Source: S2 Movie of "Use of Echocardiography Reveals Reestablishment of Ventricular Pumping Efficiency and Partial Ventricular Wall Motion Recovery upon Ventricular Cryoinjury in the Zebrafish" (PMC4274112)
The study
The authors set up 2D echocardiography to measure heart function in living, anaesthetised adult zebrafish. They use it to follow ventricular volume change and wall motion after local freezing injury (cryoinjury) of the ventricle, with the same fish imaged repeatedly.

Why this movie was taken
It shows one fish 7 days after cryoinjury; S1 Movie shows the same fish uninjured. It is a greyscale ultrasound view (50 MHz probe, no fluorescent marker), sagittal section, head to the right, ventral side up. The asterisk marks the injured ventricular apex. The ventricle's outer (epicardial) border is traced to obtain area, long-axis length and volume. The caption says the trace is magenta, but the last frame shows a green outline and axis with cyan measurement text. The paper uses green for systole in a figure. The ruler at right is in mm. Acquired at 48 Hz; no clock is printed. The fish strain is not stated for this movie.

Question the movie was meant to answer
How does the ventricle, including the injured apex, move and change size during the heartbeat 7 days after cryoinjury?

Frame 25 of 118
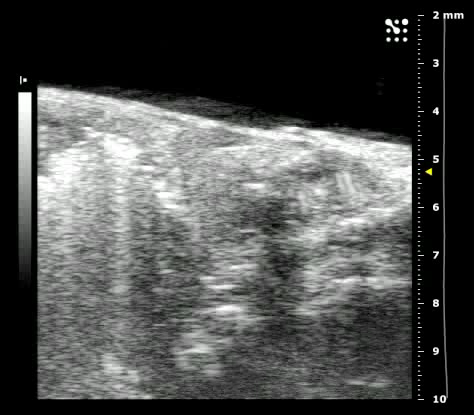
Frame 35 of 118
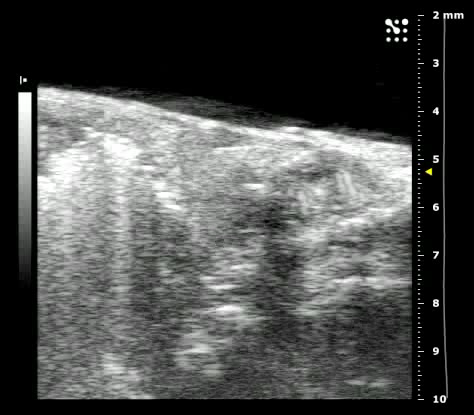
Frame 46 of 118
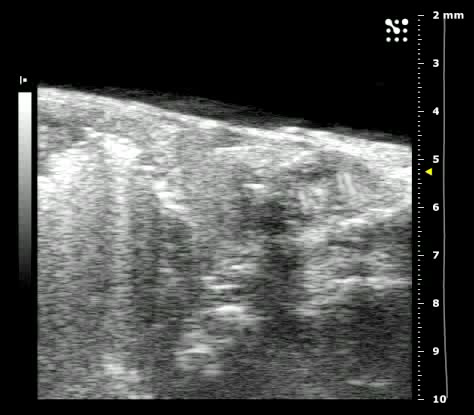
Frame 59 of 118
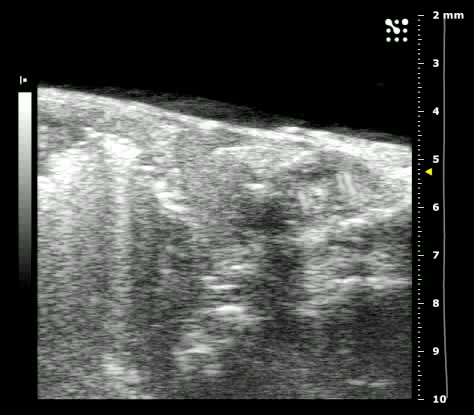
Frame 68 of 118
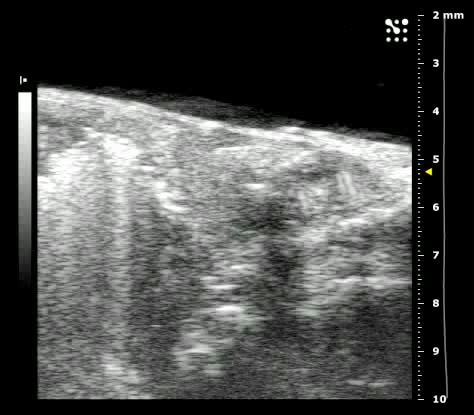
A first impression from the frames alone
Incoming blood seems not to reach the injured apical third during filling. Seen: while blood enters from the atrium, the echo grain is renewed from frame to frame in the base and middle of the ventricle but changes much less near the marked apex. According to the earlier notes, most of the same third is scrambled in the recording of the same fish before injury. Known: cryoinjured zebrafish muscle is replaced for weeks by inflammatory and matrix-rich tissue. Inference: the spaces between apical trabeculae may be closed, so the patch is excluded from filling as well as from contraction. Unlabelled ultrasound would then give a living map of the injured volume. Section plane, nearby body-wall echo and video compression could mimic it.

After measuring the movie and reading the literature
Injured heart tip changes less during filling
In one zebrafish heart a week after freezing injury, the ultrasound grain changes from frame to frame in the middle and base of the ventricle as it fills but much less in the injured tip, which fits the solid wound plug seen in the paper's stained sections of other fish but does not prove that blood is kept out.

Blood moving through a trabeculated ventricle rearranges the scatterers that make ultrasound grain, so grain loses its resemblance between frames; still, solid tissue keeps it. Two things should come first. No test here identifies blood: there is no Doppler, raw signal or section of this fish. And the pattern did not clearly repeat in the second injured fish.

The observation itself holds, in 1 of 1 filling phase of 1 fish. In S2 frames 31-54, correlation is 0.93-0.96 in the apical third of the authors' outline and falls from 0.84 to 0.57 toward the base. No apical pixel drops below 0.8, against 28-79% elsewhere. Before injury (S1) the apex of the same fish is renewed: 49-76% of its pixels drop below 0.8.

The injured heart pumps less, so I matched frame pairs by renewal in the rest of the ventricle. The injured apex changes less in 5 of 5 bins, by 1.4 to 3.3-fold, though quartiles touch in the lowest bin and neighbouring pairs are not independent. Apical contrast is similar and small shifts do not explain it. The codec freezes quiet pixels and so exaggerates the difference.

Evidence against full exclusion: over 15 frames the apical pattern is mostly lost, even after a motion search (0.50-0.59, chance 0.31-0.33), while the body wall keeps 0.94. 'Renewed less' is therefore supported; 'blood does not reach it' is not shown.

Sham S5 and basal S6 show renewal to the top of the ventricle. In the second fish, renewal begins about 0.5 mm below the skin before injury, 0.8 mm at 7 days and 0.6 mm at 60 days. The direction fits, but lines were placed by hand, the order reverses at a stricter threshold, and the asterisk region is not quiet.

The best explanation is ordinary: the apical wound plug, which the paper's 7-day sections show as solid tissue under open trabeculae (Figs 3B, 5G). I give it about 55%; lost muscle deformation, weaker flow and a changed section plane remain.

The paper reports poor shortening and akinetic segments; its five figures, all viewed, do not show filling or grain change. Nearest opened work tracks speckle for wall motion after cryoinjury (PMC4390243) or measures echo statistics after amputation (PMC6806172). What is left as new is a possible technical use of grain renewal, seen in one fish. Raw data with matched histology in several fish would settle it.

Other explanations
1) Generally weaker beat and flow (on-screen EF about 18% v 41%): explains lower renewal everywhere; the matched bins argue it is not all. About 15%: exchange at the far end may fall more than in proportion. 2) Loss of apical muscle deformation (akinesia) rather than of blood: grain also decorrelates when muscle strains or rotates; small-motion tolerance changes little, but strain and out-of-plane motion were not separable. About 15% as main cause; it may act with the wound plug. 3) Different section plane or heart position between sessions: traced area 4128 v 2764 px, and the authors warn of rotation between sessions. Not testable here; about 10%. 4) Body-wall haze or compression: pure static haze is against the loss of apical correlation over 15 frames, and S1 shows apical renewal through the same 15-frame key interval; but the codec leaves 35% and 26% of apical pixels unchanged against 5-15% elsewhere, so it exaggerates the contrast. About 5% as main cause.

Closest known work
Nearest opened: PMC4390243 (passages): speckle-tracking echocardiography of cryoinjured adult zebrafish; same model and modality, regional wall motion and deformation including apex. It uses speckle that persists; the passages read do not map where speckle is renewed. PMC4274112 (source, opened): injured plug in histology, akinesia scored. PMC6806172 (passages): Nakagami echo statistics of amputated zebrafish hearts, raised at 3 days and attributed to fibrin clot with trapped red cells; label-free wound-sensitive ultrasound, but a different injury and a ventricular ROI, not a frame-to-frame map. Listings only, not opened: PMC6863465, PMC7509671 (ultrasound speckle decorrelation for blood flow), PMC3078894 (cryoinjury model). Left as new: only the use of B-mode grain renewal to outline a zebrafish heart wound, in one fish.

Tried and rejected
Rejected as sole causes: static clutter (key-frame correlation), motion of 1-2 px, low apical contrast. Disfavoured: general weakness (matched bins). A check returned no output; its tests were rerun in a check. Went against my first reading: tracking the apical patch over 15 frames (0.50-0.59, null 0.31-0.33) and the S7 depth profile, which shows no clearly quiet zone at the asterisk and a result that depends on threshold.

